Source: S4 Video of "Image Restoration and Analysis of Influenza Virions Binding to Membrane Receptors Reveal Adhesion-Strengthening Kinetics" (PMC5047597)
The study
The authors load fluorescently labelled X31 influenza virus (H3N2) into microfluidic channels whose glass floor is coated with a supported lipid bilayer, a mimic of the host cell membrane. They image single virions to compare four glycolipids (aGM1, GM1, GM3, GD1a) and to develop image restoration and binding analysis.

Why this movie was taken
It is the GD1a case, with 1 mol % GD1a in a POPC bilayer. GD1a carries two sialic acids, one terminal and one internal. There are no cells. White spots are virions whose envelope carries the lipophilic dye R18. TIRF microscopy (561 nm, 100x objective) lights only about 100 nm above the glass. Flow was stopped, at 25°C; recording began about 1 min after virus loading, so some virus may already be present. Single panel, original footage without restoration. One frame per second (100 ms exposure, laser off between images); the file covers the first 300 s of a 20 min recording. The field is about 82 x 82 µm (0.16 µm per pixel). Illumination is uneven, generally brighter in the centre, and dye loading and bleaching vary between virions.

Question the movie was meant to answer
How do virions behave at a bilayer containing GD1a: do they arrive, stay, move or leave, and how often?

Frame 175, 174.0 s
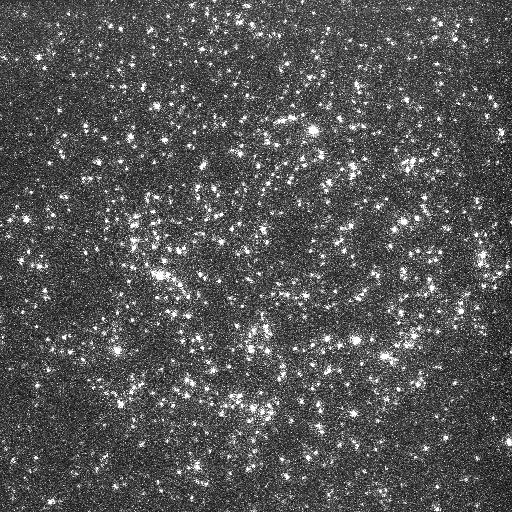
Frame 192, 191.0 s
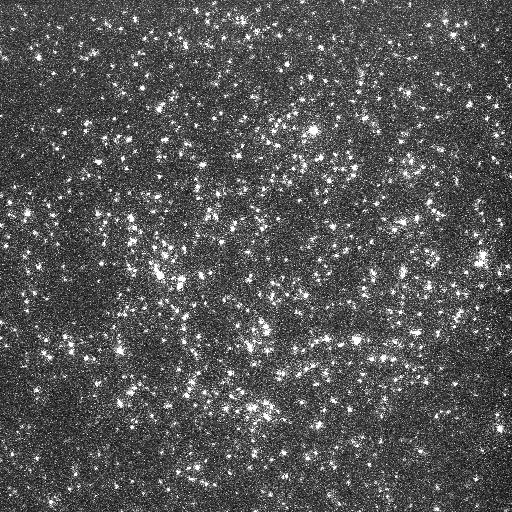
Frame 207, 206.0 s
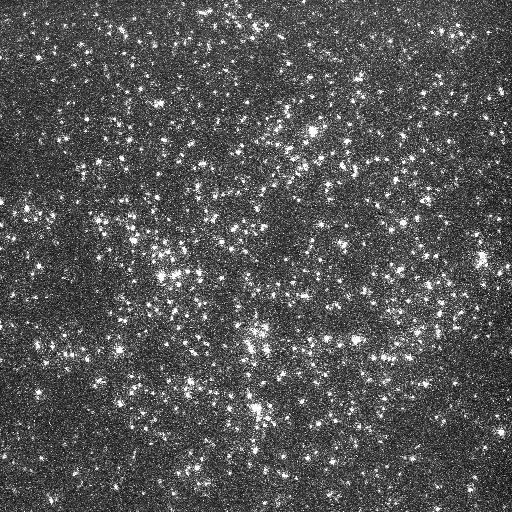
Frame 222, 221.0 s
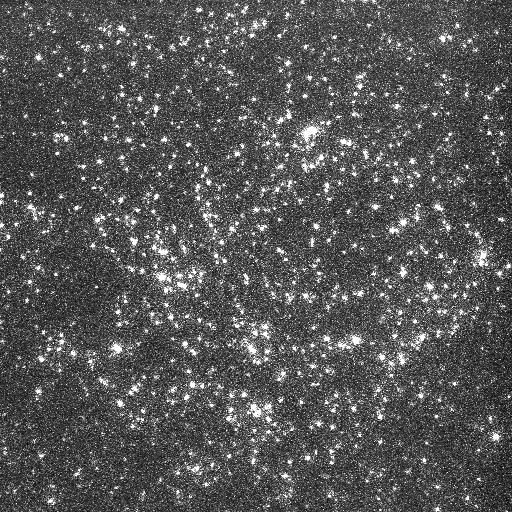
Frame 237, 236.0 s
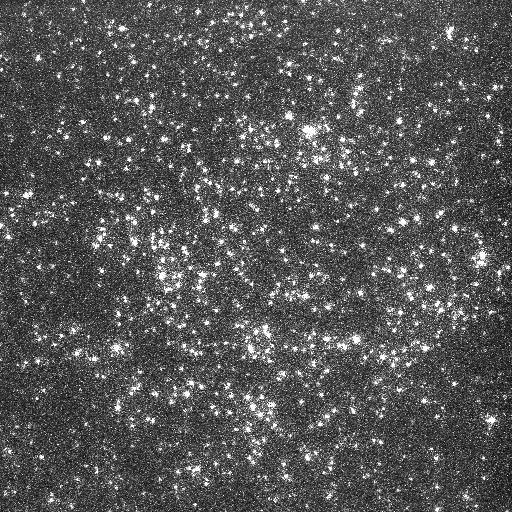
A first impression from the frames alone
A very bright sliding particle meets a dimmer lodged virion and is captured for over a minute. Seen in frames: the particle enters from the edge around 172 s, drifts several micrometres with pauses, reaches a dimmer virion at about 228 to 231 s, and by 234 s forms one compact spot that barely moves to the end. The surroundings are sparse, so identity is fairly secure. Stopping exactly at an occupied site suggests that a bound virion, or whatever holds it, can trap another. Inference: virus-virus contact, locally depleted or gathered GD1a, or a shared bilayer defect could do this. If common, capture would help explain why the held population grows.

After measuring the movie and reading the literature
Two drifting virus spots meet and slow down
In one event, a very bright, probably multi-virus particle wandering over an artificial membrane meets a dimmer, slowly creeping virus and both stay together, moving much less, to the end of the movie; counted across this movie, arriving viruses do not stay longer beside other viruses than on empty membrane.

Influenza virions on a GD1a bilayer do not simply land and stick: 744 of 1,574 longer tracks in this movie wander. The question was whether one bright wanderer was trapped by a virion already lodged in the lower right corner.

The key test came out against capture as a general habit. Of arrivals overlapping a held virion, 6 of 56 stayed 20 s or more, against 10 of 82 on empty membrane; with creeping hosts included, 7 of 83 against 22 of 134. The same test recovers the meeting in question, so it can see such events. Cause cannot be tested here, because it needs two colours and a labelled bilayer.

The single meeting is real. The bright body is at the right edge by frames 140-150, earlier than stated. It wanders with pauses, reaches a dimmer spot at frames 223-231 and overlaps it from 232-234. Its one-second mean squared displacement falls from 5.25 to 0.96 px2 and stays low; a fixed spot gives 0.31 px2, so this is not drift. The restored movie shows it too.

Two parts of the description fail. The dimmer virion was not lodged: it had crept for almost three minutes and had just made an excursion and returned. The product is not always one spot: a satellite stands 1.0-1.5 um away around frames 252-262, of uncertain identity.

Several measurements favour a true association. The slowing coincides with the meeting in a sparse corner, the pair moves less than either partner, and a similar merger near (71,137) is visible by eye. Large-particle slow-downs have more close neighbours than other slow periods (0.18 against 0.09, P=0.016), but not more than just before slowing (0.21). Slow-downs are also frequent, in 14 of 74 large-particle tracks, so one coinciding with a meeting is not surprising.

The paper reports stop-and-go motion and extra surface diffusion on GD1a. Its figures plot the growing held population and residence times, not meetings, and FRAP shows a mobile bilayer. Crawling, gliding and rolling of influenza virus are published; I found no report of capture by a bound virion.

Most likely this is a chance meeting followed by ordinary settling of a multivalent clump (about 60%, inferred). Association of this one pair remains possible. That capture helps the held population grow is not supported.

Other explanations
1. Real adhesion between virus and clump, giving a larger body with more membrane bonds: about 22%. For: timing, co-location for 65 s, flux rise, pair slower than either partner, one similar-looking merger by eye. Against: the satellite stands 1.0-1.5 um off at f252-262, if it is the same virion; no longer stays at occupied places in 56 and 83 host events.
2. Sticky site or locally gathered GD1a: about 12%. For: the pair settles near (487,421), close to the dim virion's mean place at f45-170 (488,418), and the bright particle paused where another virion sat until about f127 near (501,431). Against: the dim virion wandered and left on an excursion; R18 mobile fraction 1.04 +/- 0.02 in the GD1a bilayer, which measures the bulk bilayer and not this site; site-specific stopping was not tested.
3. Optical overlap only: about 5%. Against: the sharp fall in mobility.
4. Drift, bleaching or display scaling: about 1%. The fixed reference spot and the relative motion exclude drift; saturation weakens only the flux argument.

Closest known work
Nearest, opened: PMC5047597 (source) reports stop-and-go and surface diffusion of X31 on GD1a and adhesion that strengthens with time; what is left over is one particle meeting followed by slowing, not described in the passages and figures seen. PMC5366856 (opened, passages): R18-labelled influenza A crawls and occasionally glides on fetuin-coated glass, with more immobile virus at high receptor density; fixed receptors, no virus-virus capture in the passages read. PMC6107293 (opened, passages): NA-dependent rolling and viruses assisting each other's self-elution; bulk interferometry, cooperation of the opposite sign. PMC3828148 (opened, passages): SV40 on GM1 gathers receptors and becomes virtually immobile; different virus, largely simulated, no particle pairs. Not opened, search listing only: PMC11129298 (nanoplastic transport on POPC), PMC9933614 (theory of membrane-mediated interaction between particles). Seven literature searches found no sliding influenza virion captured by a bound one; open papers only, so this is a limited search.

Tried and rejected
Not possible here: two-colour virus, labelled bilayer at the site, and direct position tests below about 3 px, because overlapping spots are detected as one (the 0% of arrests within 3 px in a check is a blind spot). Drift rejected. First overlap test without de-duplication: 4 of 49 against 5 of 77 staying 20 s, and 51% against 66% staying 5 s; replaced by a check, which removes repeats, allows creeping hosts and recovers the target as a positive control. In a check stays of 5 s or more are 29 of 56 against 43 of 82, and 42 of 83 against 94 of 134. The test counts flux steps and does not separate sliding arrivals from landings out of solution; empty sites were matched by distance, not by illumination. Occupied-versus-vacant step sizes abandoned: the vacant set is dominated by re-detected fragments of the same virion. Two-Gaussian fit unstable outside f224-231 and f252-262. Unmatched neighbour control replaced by the matched one. Other lipids: too few mobile particles.

